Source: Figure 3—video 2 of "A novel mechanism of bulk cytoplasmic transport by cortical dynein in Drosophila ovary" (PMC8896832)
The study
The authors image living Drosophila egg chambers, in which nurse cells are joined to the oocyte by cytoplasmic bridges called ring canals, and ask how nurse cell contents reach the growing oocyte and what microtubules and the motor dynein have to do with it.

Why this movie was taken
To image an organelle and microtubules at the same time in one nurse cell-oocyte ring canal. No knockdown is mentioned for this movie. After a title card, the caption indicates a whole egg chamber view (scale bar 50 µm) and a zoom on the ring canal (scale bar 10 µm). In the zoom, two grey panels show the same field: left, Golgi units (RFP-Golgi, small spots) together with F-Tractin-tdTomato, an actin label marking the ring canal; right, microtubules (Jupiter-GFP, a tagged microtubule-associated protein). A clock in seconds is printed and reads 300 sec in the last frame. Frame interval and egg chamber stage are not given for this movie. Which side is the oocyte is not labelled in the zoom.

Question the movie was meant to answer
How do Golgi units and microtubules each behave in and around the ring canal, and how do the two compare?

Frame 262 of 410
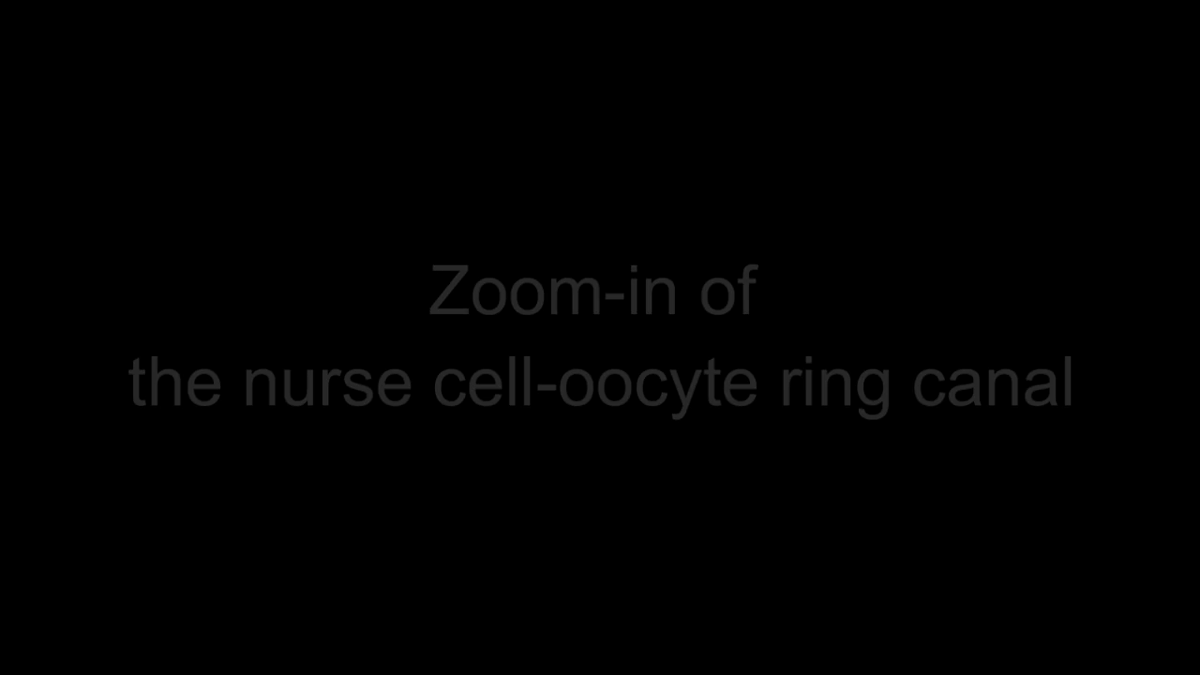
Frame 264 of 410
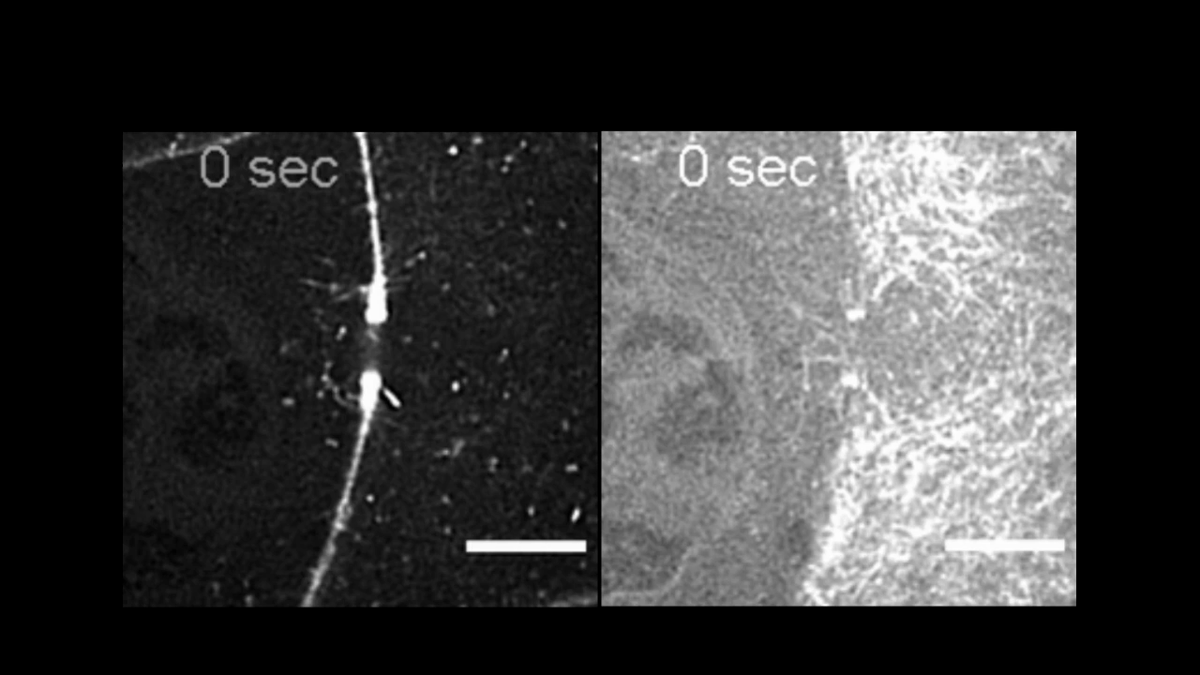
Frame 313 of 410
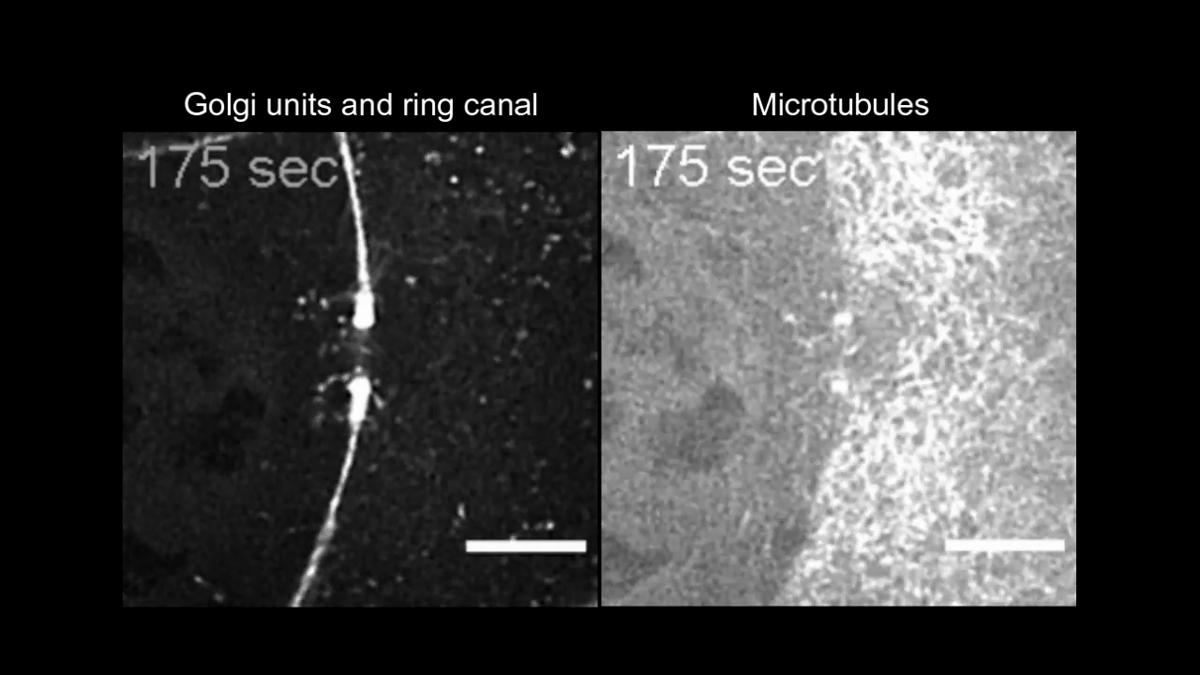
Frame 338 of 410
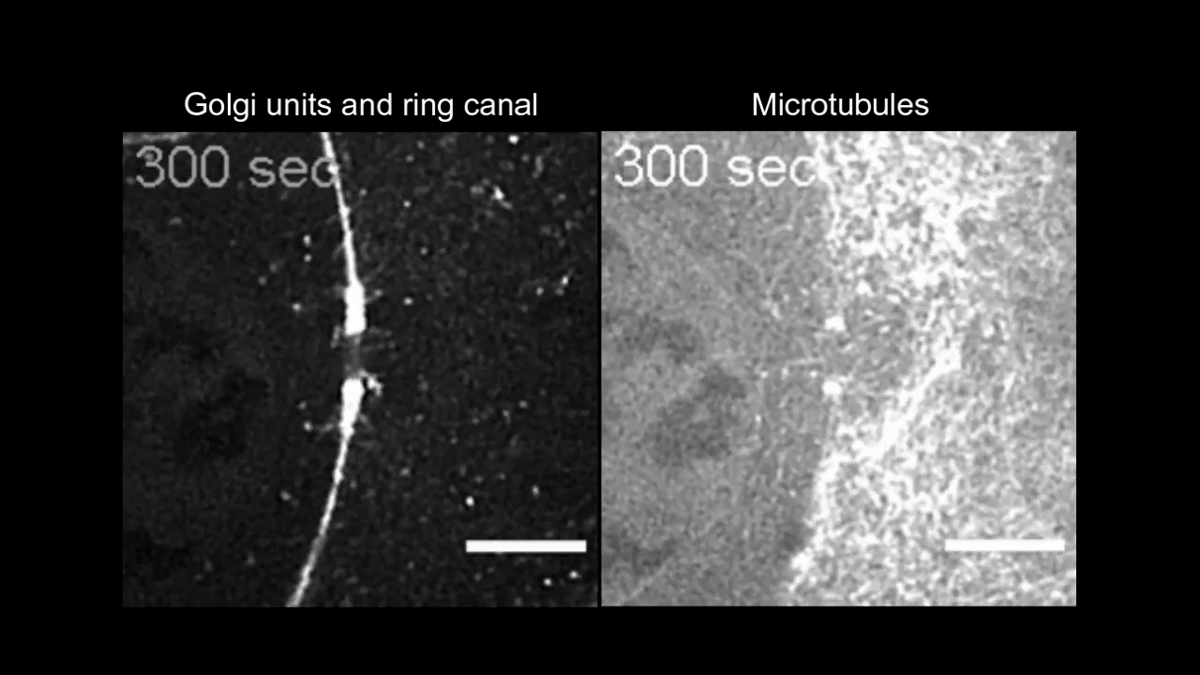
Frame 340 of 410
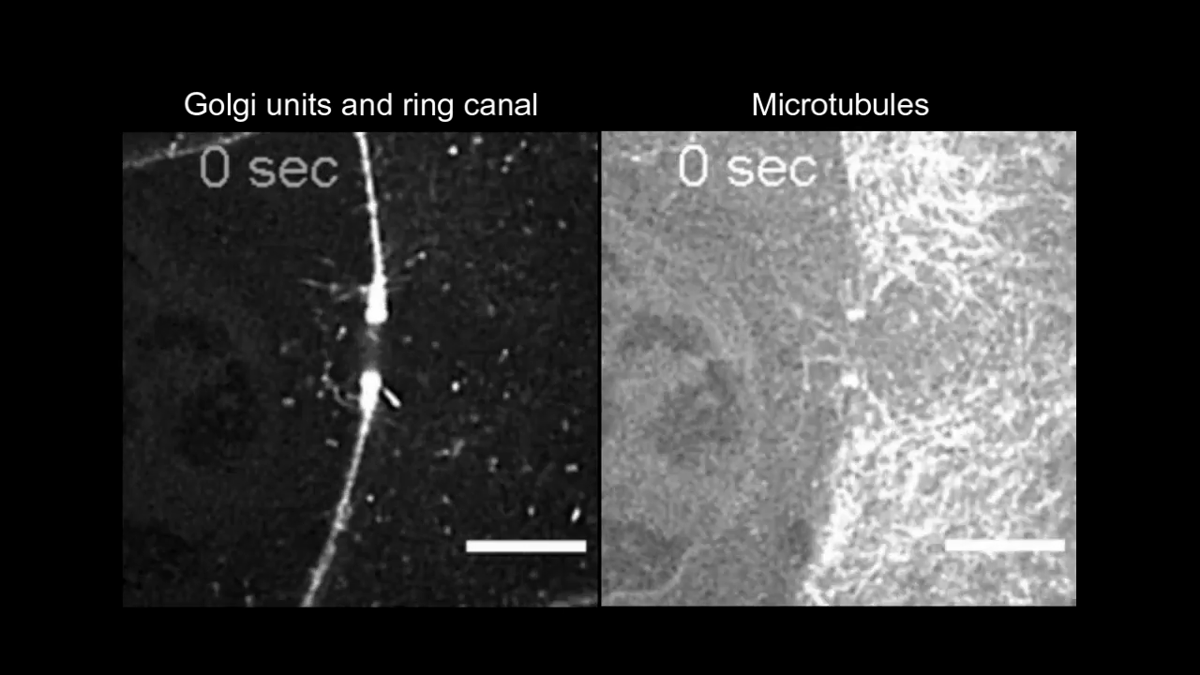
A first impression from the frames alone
Microtubules cross the canal as cargo, in the same direction as Golgi units and at overlapping speeds. Seen: a Golgi unit and later a Golgi cluster pass the rim toward the oocyte at about 0.1 µm/s (65-85 s and 195-235 s). A short filament about 2 µm long moves inward with both ends shifting (about 75-175 s, about 0.02 µm/s). A bent filament's front advances about 3 µm past the rim at about 0.1 µm/s (185-215 s). Hardly any unit goes back. Established: growth from one end would not move both ends of a filament, and motors walking on fixed rails would leave the rails in place. Inference: at least some microtubules are transported, and a shared carrier (moving cytoplasm or sliding filaments) explains the match better than Golgi units walking on stationary tracks. The driver is not identified, and only the short filament is clearly carried.

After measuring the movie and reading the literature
A microtubule and Golgi move into the oocyte
In one living fly egg chamber, 1 of the 2 microtubules that could be followed was clearly carried from a nurse cell into the egg cell, and Golgi bodies moved mostly the same way (15 tracks inward, 2 outward, 20 with little net motion), which is what the paper itself reports for this video.

What this movie cannot show comes first: it does not test what drives the motion, whether Golgi units and microtubules share a carrier, or whether any Golgi unit is bound to a filament. It shows direction in one canal of one chamber, in one plane.

A nurse cell feeds the oocyte through a ring canal. If microtubules were only fixed rails, they should stay while Golgi units pass. One of the two filaments I could follow does not stay. From 75 to 190 s its tail, centroid and front advance at 0.022, 0.018 and 0.016 µm/s, from 1.1 µm before the rim plane to 1.0 µm past it. The rim drifts the other way and was subtracted. End growth would not move the tail. Its visible length does vary and shrink, so passage through focus is not fully excluded. The second, bent filament sends its front in at about 0.16 µm/s by eye, but its rear is unseen and its kink hardly moves, so growth and sliding cannot be told apart.

Golgi motion is biased inward: 15 tracks inward, 2 outward and 20 with little net motion, of 37 that include static spots. At step level 149 go inward and 63 outward. One track reaches 0.10 µm/s; the mean step is 0.021 µm/s, close to the short filament. Whole-window correlation is inward in both channels, above shuffled order. 'Overlapping speeds' is therefore fair as a broad range.

In other movies the inward bias appears in 3 of 4, but for microtubules alone it is clear in 1 of 3 control channels, weak in one and absent with EMTB, where lengthwise motion may be hidden. The one dynein-depleted canal has no significant bias, yet its sampling and control are weak.

The reading is supported because the paper supports it, with many more objects. For this very video the authors write that organelles move together with microtubules and could be carried in bulk by gliding microtubules, and keep open that cargo motors walk on moving filaments. They plot microtubules, particles and mitochondria at 118-141 nm/s and show inert particles moving. Dynein-dependent microtubule transport was also inferred in early cysts.

Left as new are per-object speeds for one movie and a possible unevenness: one slow filament beside one fast Golgi unit. The matching averages argue against making much of it. The finding is real, already published in the source, and of low interest.

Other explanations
1. Golgi units walk on, or add motor stepping to, microtubules that are themselves moving: about 30% as a contributor. For: 1 unit at 0.10 µm/s beside a filament at 0.02; the authors cannot completely exclude it. Against: mean Golgi step matches the filament; inert particles move in the paper.
2. Uneven flow or attachment to canal actin slows the short filament: about 40%. For: F-Tractin strands in the canal and pausing Golgi near -3 µm. Against: no contact shown; the population shift is as slow as this filament, so it may be ordinary here.
3. Growth from one end: about 3% for the short filament (tail advances); about 40% for the bent one.
4. Passage through focus or treadmilling: about 10% for the short filament. For: single plane, visible length 1.2-3.3 µm and shrinking. Against: steady slope over 115 s.
5. Stage drift or display artefact: under 2%; the drift has the opposite sign and was removed.
6. Golgi walking on wholly stationary tracks: about 5%; against it stands one filament, plus the paper's photoconversion and Patronin data as described there. The EMTB null is the only measurement of mine that leans its way.

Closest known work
PMC8896832 (source; opened, passages and figures): same observation and interpretation, with microtubules N = 159, bright-field particles N = 143, mitochondria N = 147, inert particles and dynein knockdown. Left as new: only per-object speeds for this one movie. PMC7612008 (opened, passages): infers dynein-dependent transport of Patronin-stabilised microtubules into the future oocyte in early cysts; earlier stage, no Golgi or canal speed in those passages. PMC5688094 (not opened, abstract opening only): advection inside the oocyte, not through ring canals.

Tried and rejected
Scale of 14.5 px/µm from the thumbnails: replaced by the measured 11.8. Second loop as a replicate: it is a replay. Golgi track median (0.014 µm/s): not used as a transport speed because static rim and actin spots are included. No shuffled null was made for the 15-against-2 track count; the null is for step means only. EMTB zero shift: reported as a measurement against, with the aperture problem noted. fig2-video6: too coarse to decide dynein dependence; zip-RNAi not measured. Correlation nulls were made at lag 1 only. Pairing of Golgi units to filaments was not attempted.

